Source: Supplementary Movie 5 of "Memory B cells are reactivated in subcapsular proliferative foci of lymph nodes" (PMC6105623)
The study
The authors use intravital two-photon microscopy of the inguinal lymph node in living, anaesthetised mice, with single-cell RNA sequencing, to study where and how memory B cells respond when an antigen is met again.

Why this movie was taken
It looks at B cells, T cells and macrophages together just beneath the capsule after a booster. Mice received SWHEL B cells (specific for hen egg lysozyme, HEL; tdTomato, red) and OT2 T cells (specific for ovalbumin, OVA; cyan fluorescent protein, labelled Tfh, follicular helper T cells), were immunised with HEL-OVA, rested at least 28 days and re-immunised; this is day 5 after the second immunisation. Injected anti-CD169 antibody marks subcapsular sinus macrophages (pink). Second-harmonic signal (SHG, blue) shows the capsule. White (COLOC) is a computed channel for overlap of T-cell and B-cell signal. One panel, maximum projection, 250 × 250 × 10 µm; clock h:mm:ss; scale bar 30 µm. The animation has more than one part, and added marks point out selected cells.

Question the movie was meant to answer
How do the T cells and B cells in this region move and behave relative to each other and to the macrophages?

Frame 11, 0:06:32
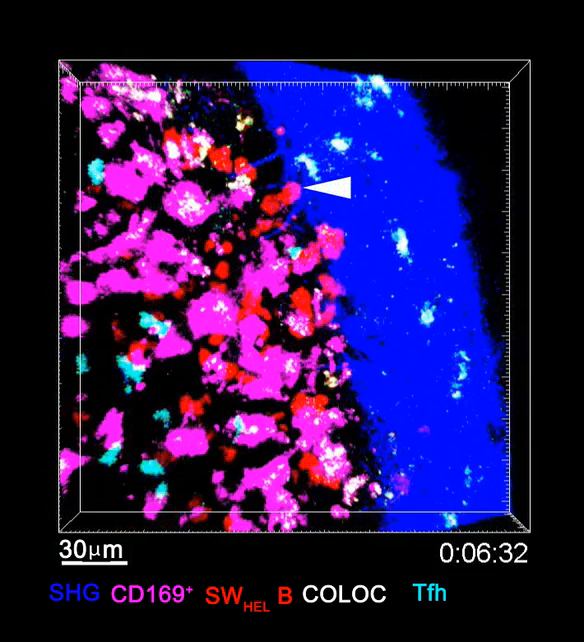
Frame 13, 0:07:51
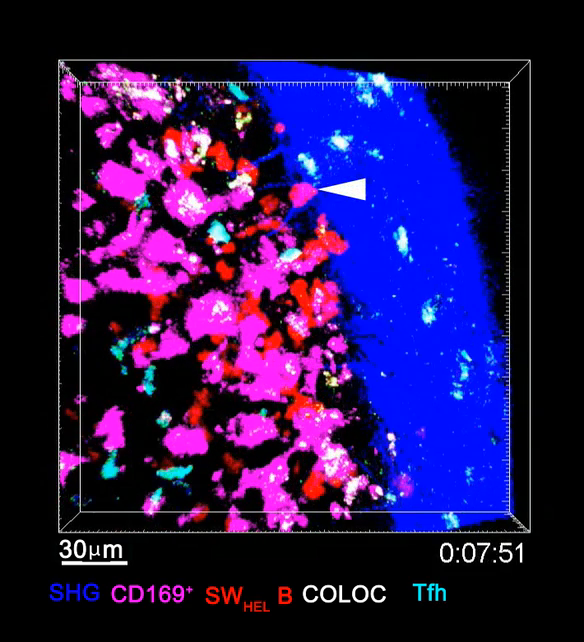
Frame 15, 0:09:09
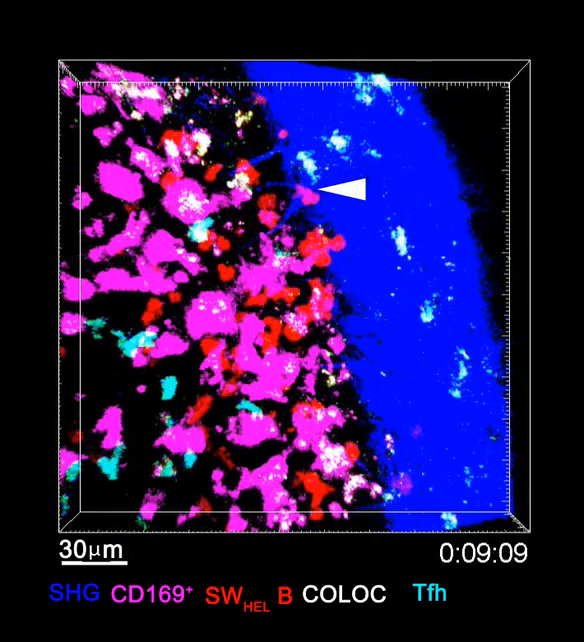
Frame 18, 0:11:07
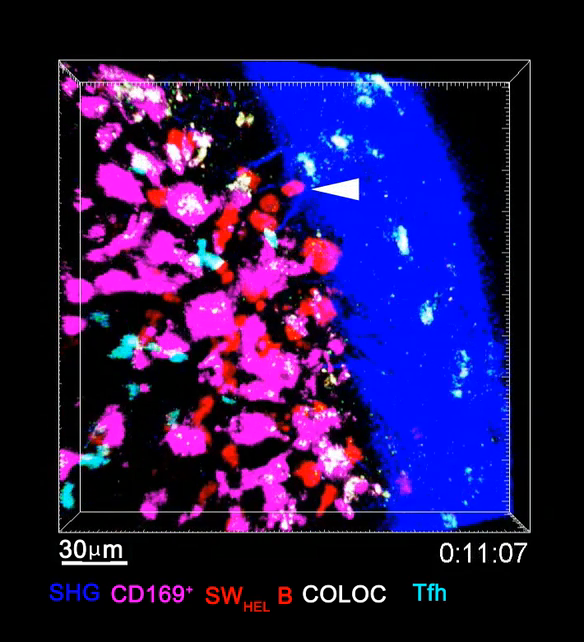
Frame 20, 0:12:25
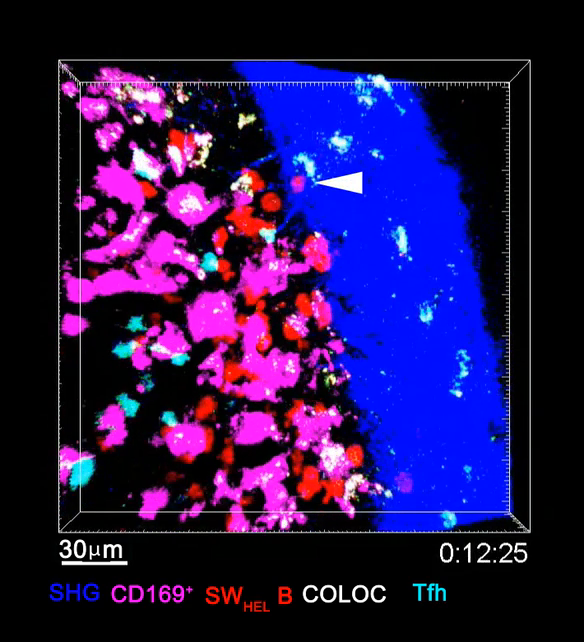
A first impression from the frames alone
The most stationary B cells sit beside macrophages that contain speckles. Seen: while many B cells stretch and exchange places, B-cell signal stays for many minutes at several sites that share one feature, a speckled core. These include a B cell on the upper speckled macrophage, one attached to the yellowish body, and a rounded one beside the lower whitish cluster from about 12:25 to the end. The collared macrophage is also speckled. Inference: speckled macrophages may hold retained antigen or immune complexes that anchor memory B cells, or they may be ingesting them. The notes treated speckles as a nuisance and described only one anchoring site.

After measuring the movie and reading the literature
Some parked B cells sit beside speckled macrophages
In one movie, 7 of 19 places where B-cell signal stayed still for about ten minutes lay within 6 µm of a bright speckle, about twice what chance predicts, but the two stillest did not, and the source paper already shows that stationary plasma cells rest on these macrophages.

The tests that would settle the interpretation cannot be run: this movie has no plasma-cell reporter, no labelled antigen and no animal without fluorescent lymphocytes. The strong form of the observation also fails. Of 19 places where cell-sized B-cell signal stayed still for about ten minutes, 12 are more than 6 um from any persistent speckle, and so are the two stillest.

What remains is a modest preference. Seven of 19 parked sites lie within 6 um of a speckle, where about 3.3 would be expected from the area B cells visit (P = 0.002; within 8 um 9 of 19, P = 0.006). Two of the seven may be one cell. A pixel measure agrees: 24% of red-visited pixels near speckles have runs of at least 15 frames, against 9.5% elsewhere, and this survives other thresholds, removal of any one of six clusters, and comparison at equal distance from the capsule to 50 um. Against it, the distance curve rises again at 12-16 um, the count by cluster gives P = 0.03 or 0.21 depending on the rule, four of ten tissue clusters hold no parked cell, and movie 4 shows only a trend (P = 0.055-0.18).

Three of the four named sites are real. A rounded cell settles on the yellowish body at about frames 15-17 and another beside the lower cluster at about frame 15; both stay to frame 40. The upper red body is wedged between speckled masses. At the collared macrophage cells trade places.

The stillness has an ordinary explanation. On the same day, using a Blimp-1 reporter, the authors show rounded, immotile Blimp-1+ cells arrested on these macrophages among fast Blimp-1neg cells. The parked cells look alike, but that identity is inferred. The speckles are probably autofluorescence: they are bright in all display channels, similar clusters lie over the capsule, and the Fig. 4d legend points out autofluorescent macrophages. COLOC would mark such bodies without T-B contact; this too is inference. Antigen anchoring has no direct evidence. Ingestion stays possible at the upper site, but the other two cells arrive whole and stay so.

The nearest paper is the source itself. Only the roughly twofold preference for speckles, in one 26-minute field, is left as new; five searches did not find it.

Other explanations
1. Retained antigen or immune complexes anchor memory B cells, 10%. For: prolonged B cell-SCS macrophage contact with calcium rise and uptake is known. Against: 12 of 19 parked sites are away from speckles and 4 of 10 tissue clusters hold none; no labelled antigen.
2. Engulfment, or ingested tdTomato, 12%. For: the upper red body is enclosed by speckled and CD169+ material for most of the movie; CD169-lineage macrophages capture dead B-cell fragments. Against: 2 of the 3 confirmed named cells arrive as B-cell-sized bodies and show no visible fragmentation to frame 40.
3. Autofluorescence bleeding into red, 8%. For: speckles are strong in red. Against: the lower site has no red to frame 13 while speckles are present.
4. Chance or crowding in one 26-min field, 10%. For: few independent sites; cluster-level P up to 0.21; non-monotone distance curve; movie 4 not significant. Against: site-level P = 0.002-0.006 and a robust pixel test.

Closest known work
Nearest: PMC6105623 (source, opened). Same: rounded SPF cells arrested on CD169+ macrophages, day 5 of recall, with a plasma-cell reporter. Differs: no grading of macrophages by speckles. What is left as new is only the roughly twofold excess of parked sites near speckles in one field.
PMC9072412 (opened, passages): GC-derived memory-like B cells have prolonged contact with SCS macrophages, calcium rise and uptake of CD169-labelled material; no speckle grading.
PMC7614509 (opened, passages): CD169-lineage tingible body macrophages are non-migratory and capture apoptotic B-cell fragments; other location, bears on ingestion.
PMC8093439 (abstract opening only): intravital imaging of macrophage NAD(P)H/FAD autofluorescence; bears on speckle source.
Five searches returned no paper on B-cell or plasma-cell dwell by speckle or autofluorescence of SCS macrophages.

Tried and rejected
Rejected: 'the most stationary cells are by speckles' (top two are not; 12 of 19 are not). Rejected: one anchored cell at the collared macrophage. Not supported: clean repeat in movie 4. Checked and not the cause: replayed frames, drift, one dominant site, capsule distance. Partial concern: CD169 area fades from 36.8k to 23.8k px while speckle area rises from 5.1k to about 6k, so speckledness depends in part on display; the result holds at speckle thresholds 0.3, 0.5 and 0.7. Also against: being beside CD169 signal away from speckles gives 8.1%, no more than 9.1% away from it, so this measure does not itself show arrest on clear macrophages. Not done: blind per-macrophage scoring and 3D tracks, because the file is a projection.

